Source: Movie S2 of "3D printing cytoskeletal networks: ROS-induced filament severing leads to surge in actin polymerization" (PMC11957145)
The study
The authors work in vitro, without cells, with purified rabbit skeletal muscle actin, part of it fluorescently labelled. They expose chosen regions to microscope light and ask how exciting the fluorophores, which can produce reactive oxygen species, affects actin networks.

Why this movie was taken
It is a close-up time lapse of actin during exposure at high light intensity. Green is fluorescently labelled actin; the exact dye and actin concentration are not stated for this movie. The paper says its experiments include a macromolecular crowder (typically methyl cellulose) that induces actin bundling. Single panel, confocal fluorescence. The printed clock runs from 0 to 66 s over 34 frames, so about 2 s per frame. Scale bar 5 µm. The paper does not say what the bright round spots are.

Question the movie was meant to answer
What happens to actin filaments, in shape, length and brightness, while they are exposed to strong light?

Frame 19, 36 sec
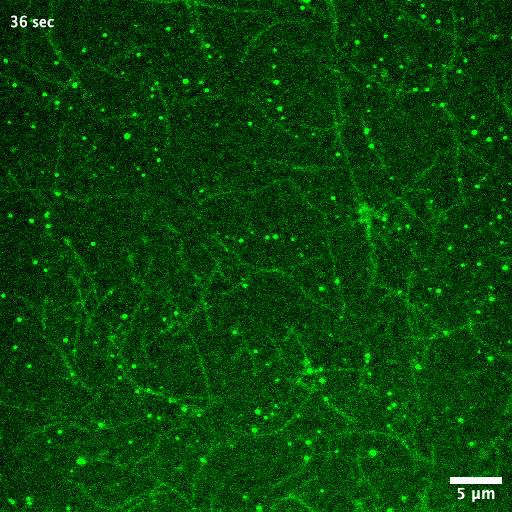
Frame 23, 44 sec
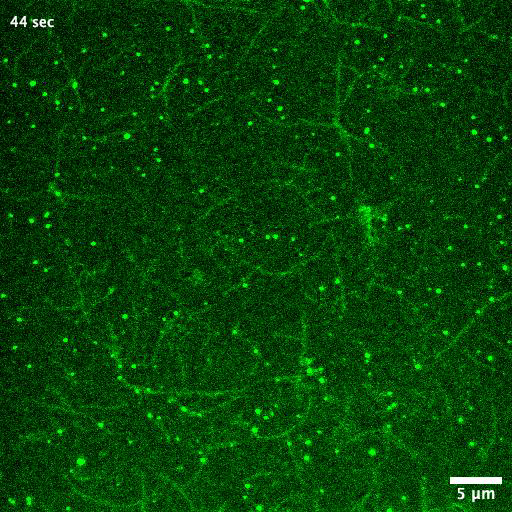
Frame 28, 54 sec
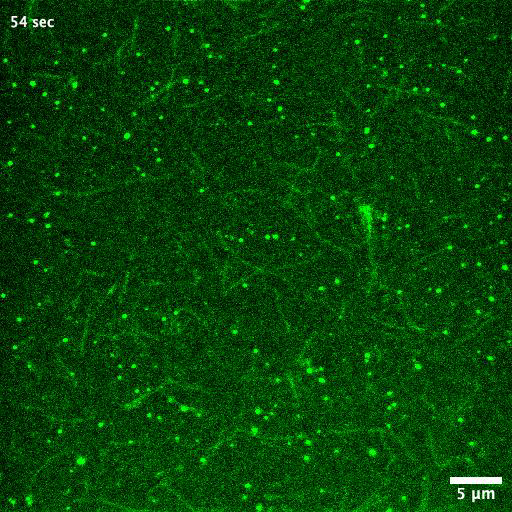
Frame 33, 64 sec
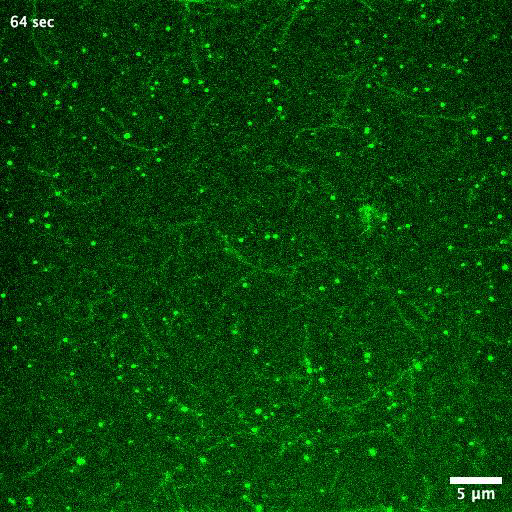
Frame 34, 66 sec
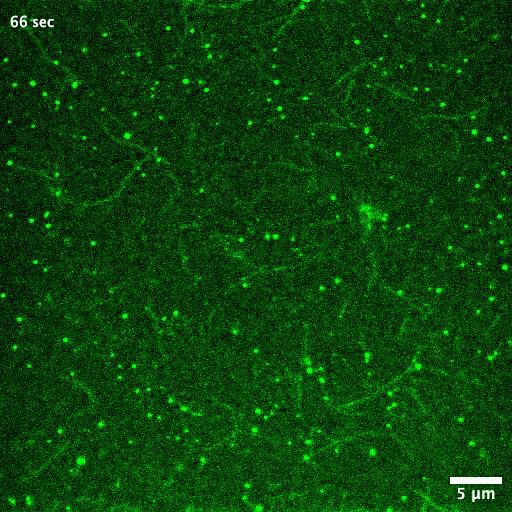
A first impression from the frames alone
Actin may be turning into many short, dim filaments, not simply disappearing. Frames: traceable strand length falls to about half, while the space between strands fills with faint pieces a few micrometres long or less. Earlier measurements found the haze constant in brightness but more than a tenth grainier. The notes attributed this to rescaling of the movie. Established: each severing event creates new filament ends, and ends can elongate if free monomer exceeds the critical concentration. Inference: the rising graininess may be partly real, produced by a growing population of short, fast-moving filaments. Polymer moved from strands into this pool could also offset bleaching of the haze. Severing would then redistribute actin and might even seed growth, which a count of long strands would miss.

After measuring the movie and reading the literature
Light chops actin into short, dim moving pieces
In one movie under strong light, long actin strands fade while the space between them gains faint, fast-changing fine texture that fits short cut pieces, as the authors already report, although most of the visible extra graininess is camera noise amplified by brightness correction.

The claim is that strong light turns long actin strands into many short, dim filaments, and that this partly explains the growing grain of the haze. Two limits come first: no total-polymer measure or dark control exists for this movie, and most of the grain is noise.

The strands do fade. In the one field filmed, detected length falls from about 1,130 to 490 µm in 66 s and strand light by two thirds. Short pieces are visible and counted more often, 25-39 per frame early against 46-59 late. That is weak evidence: dimmed early frames give 27-39, and the counter misses most pieces I inserted.

Pixel noise rises 13-14% in SD while the field mean stays flat, as when a bleaching movie is brightened to constant level. This supplies roughly 85-90% of the added variance. Constant field brightness is a display product; the haze probably dims 15-20% in raw units (inference).

A smaller part is not noise. I subtracted successive frames in strand-free areas and asked whether neighbouring pixels changed together. At 3 px (0.3 µm) covariance rises from 9.3 to 17.0; adding late noise to early frames leaves it at 9.5. Five of 5 late pairs exceed all 5 early pairs in six of six mask settings, and 4-5 of 5 exceed a worst-case display gain. Inserted short pieces reproduce it, though 1-µm pieces overshoot at other distances.

Against this, stricter masks shrink the rise to 1.47-fold at the same 6-px exclusion; at 4 px it disappears under the strictest; and a strict same-pixel test on 2.6% of the field shows none at 3 px. Thinned strands therefore contribute. Focus and drift are stable, but strands moving in depth are not excluded; one apparent break is ambiguous for that reason.

The best reading is a growing pool of short, mobile pieces, about 75% likely. Their origin by severing, the role of ROS and their length are untested here. Growth from new ends is not shown.

None of the biology is new. The paper says this very movie shows steady fragmentation into smaller pieces; Figure 1b shows speckles after light and elongation in the dark; Figure 3 models severing as the source of new ends; Figure S2 shows regrowth after light, and S4 argues against bleaching alone. Movie S1 is at the wrong scale and contaminated. What remains is a caution: graininess in this file should not be read directly as filaments.

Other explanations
1. Display gain and noise only: explains roughly 85-90% of the added variance. A texture gain up to the full noise gain (1.34) still falls short at lag 3 in 4-5 of 5 late pairs for every mask, but at lag 4 only 2-5 of 5. As the full explanation, about 7%.
2. Thinned or dimmed long strands slipping below the mask: stricter masks cut the lag-3 ratio from 1.83 to 1.47, so it contributes. As the full explanation, about 15%.
3. Strands crossing or leaving the focal plane: static-spot focus is stable, but freely moving strands in depth are not excluded. As the main cause, about 8%.
4. Bleaching alone: contrast x0.8 lowers lag-3 covariance to 7.8, opposite to the data. Under 3%.
5. Added to severing, net elongation during exposure: no measurement supports it; detected length only falls. About 8%. (Rivals overlap, so figures need not sum to 100%.)

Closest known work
PMC11957145 (opened, source): same fragmentation into smaller pieces, redistribution and growth from new ends; left as new is only the separation of display noise from real moving texture, a method point. PMC9538341 (opened at keyword passages; 2022 review): light-generated ROS alters actin polymerization, largely in cells; the passages read do not describe short-filament haze in vitro. PMC5505869 (abstract opening only): fragmentation by ADF/cofilin and accelerated barbed-end growth; protein-driven. PMC3545444 (abstract opening only): myosin fragments membrane-bound actin; mechanical.

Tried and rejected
Short-filament counts: detector too insensitive to be decisive. Whole-field power spectrum: low-frequency power falls and white floor rises, looking like noise only. Single-frame haze covariance: smaller rise, diluted by immobile structure. Constant total or spot brightness as proof that actin stayed in plane: rejected, intensity correction could force both. Ratio versus histogram correction: could not be told apart. Following single cuts by eye: ambiguous with focal-plane exit. Strictest same-pixel test: lag 3 shows no rise, but only 2.6% of the field.

